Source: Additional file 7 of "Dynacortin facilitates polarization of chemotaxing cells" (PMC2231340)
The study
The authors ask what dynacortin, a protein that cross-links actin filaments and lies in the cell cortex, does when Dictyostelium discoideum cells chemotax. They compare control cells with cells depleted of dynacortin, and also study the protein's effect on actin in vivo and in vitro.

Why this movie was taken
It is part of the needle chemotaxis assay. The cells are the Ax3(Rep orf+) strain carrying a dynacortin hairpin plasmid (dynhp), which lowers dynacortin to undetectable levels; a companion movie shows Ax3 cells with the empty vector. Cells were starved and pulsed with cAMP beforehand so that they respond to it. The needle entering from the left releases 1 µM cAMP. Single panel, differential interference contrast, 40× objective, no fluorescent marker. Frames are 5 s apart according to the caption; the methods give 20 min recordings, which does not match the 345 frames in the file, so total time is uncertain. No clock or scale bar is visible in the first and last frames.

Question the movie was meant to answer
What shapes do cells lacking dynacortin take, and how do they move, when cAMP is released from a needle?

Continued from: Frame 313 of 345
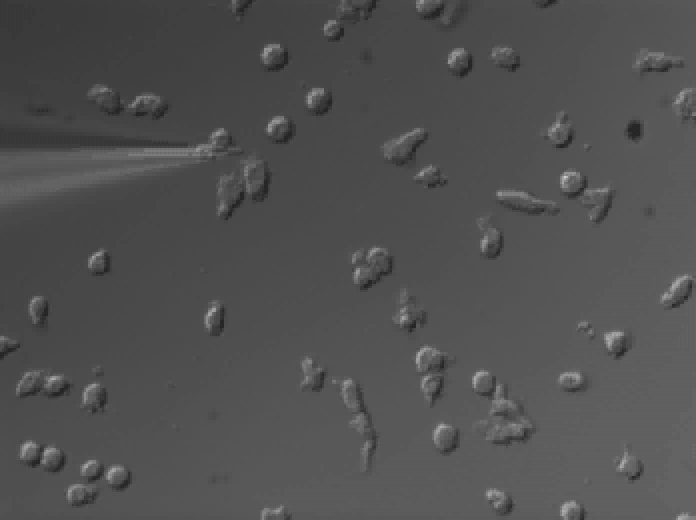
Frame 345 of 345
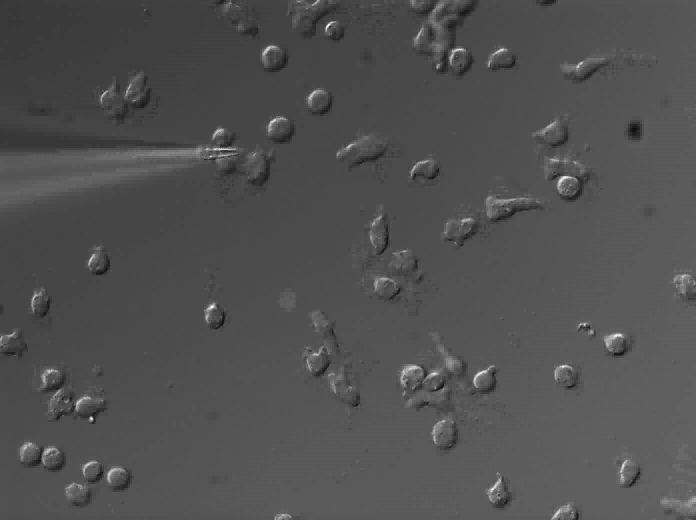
The active amoebae now combine travel toward the cAMP with increasing contact between cells. Over about 2.7 min by the caption's interval, the upper-right cell stretches long and thin, then draws in its rear, gaining about three diameters. The lower leading cell flattens beside its neighbour and advances a little over a diameter beneath the nearly still needle, so its arm did become a working front.

The streaming-like pair advances between two and three diameters, but not in strict file: midway the two cells bunch together, then one sends a narrow front ahead past a compact cell. The rod bends its front toward a smaller cell ahead. Several cells enter at the top as a group, and the lower-right pair joins the central cluster. Relayed cAMP and adhesion probably contribute, though paths converging on the needle could produce similar contacts.

In mid-field, a ragged cell joins the group while another elongates and leaves. Round cells above the tip stay inert to the end. Dynacortin-depleted cells can thus polarize and chemotax, but unevenly; in the same-strain empty-vector movie, cells are longer and head more consistently for the needle.

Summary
Starved Dictyostelium amoebae sense cAMP through surface receptors. In wild-type cells, known from other work, actin assembly builds the front and myosin II contracts the rear, while cross-linkers such as dynacortin shape the cortex. Here dynacortin is depleted, yet many adherent cells remodel, polarize and crawl. Times assume 5 s per frame, which remains uncertain.

In the first 4 min, cells mostly withdraw and rebuild protrusions out of step. By about 7 min, a few advance toward the needle behind broad, ragged fronts. From 11 to 17 min, the leading cell slims, spreads, veers and forms two opposing arms, while a distant cell becomes a steadier rod. By about 20 min, the leading cell has followed its tipward arm to the source. The needle drops at about 23.6 min for only about 25 s; the cells at the tip shorten, and one later advances again. By 29 min, distant cells are converging, some in contact. Several round cells near the tip stay inert.

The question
Cells without detectable dynacortin take many shapes: round, broad and ragged, forked, multilobed, and sometimes rod-like with a narrow tail. Individual cells switch among them, and polarity often lasts only minutes. Movement is uneven: some cells pause, veer or crawl away, but two reach the source, at up to about one diameter per minute. Frames 130 and 209 show broad and competing fronts; frames 153–189, elongation and veering; frames 209–246, arrival; frames 312–345, sustained travel.

The same-strain empty-vector movie looks different. Most of its cells become long rods, several pack at the tip within about 10 min, and streams form. Among tracked, separated cells, length-to-width ratio while moving averages about 1.6 here and 2.0 in the control. Of two-minute steps by moving cells, about 60% head within 60° of the needle here and about 80% there. Typical speeds of moving cells differ less (about 0.2 and 0.3 diameters per minute), but far more cells barely move here. Weak, changeable polarity and poor steering are therefore the likeliest effects of depletion, more than loss of the ability to move. This rests on one field per condition, the moving needle differs between them, and control cells started closer to it.

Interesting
1. Round cells near the tip shift by less than a fifth of a diameter from frame 1 to 345, and one beside the needle is pushed as the needle rises, so it is probably loosely attached. Few cells in the control field are round. They may be poorly attached, undeveloped or dying. The observation is firm, the cause unknown. Viability dyes, a cAR1 or developmental reporter, and adhesion assays would separate these.

2. Competing arms resolve when the body empties into one, as in the leading cell (frames 209–246). In other work, pseudopods form in a self-driven cycle that attractant only biases (PMC3096608), which fits. I am sure of the sequence, less of the mechanism. LimE-GFP and myosin II-GFP imaging, with a fixed needle and control cells, would test it.

3. Cells meet and travel in contact late (frames 312–345), though the clearest head-to-tail pair bunches up midway. Streams need adenylyl cyclase A at the cell rear (PMC5445419), so depletion may leave relay partly intact, but paths converging on the needle would look similar. A cAMP FRET sensor and adenylyl cyclase A-null cells would test relay; blocking cell adhesion would test contact.

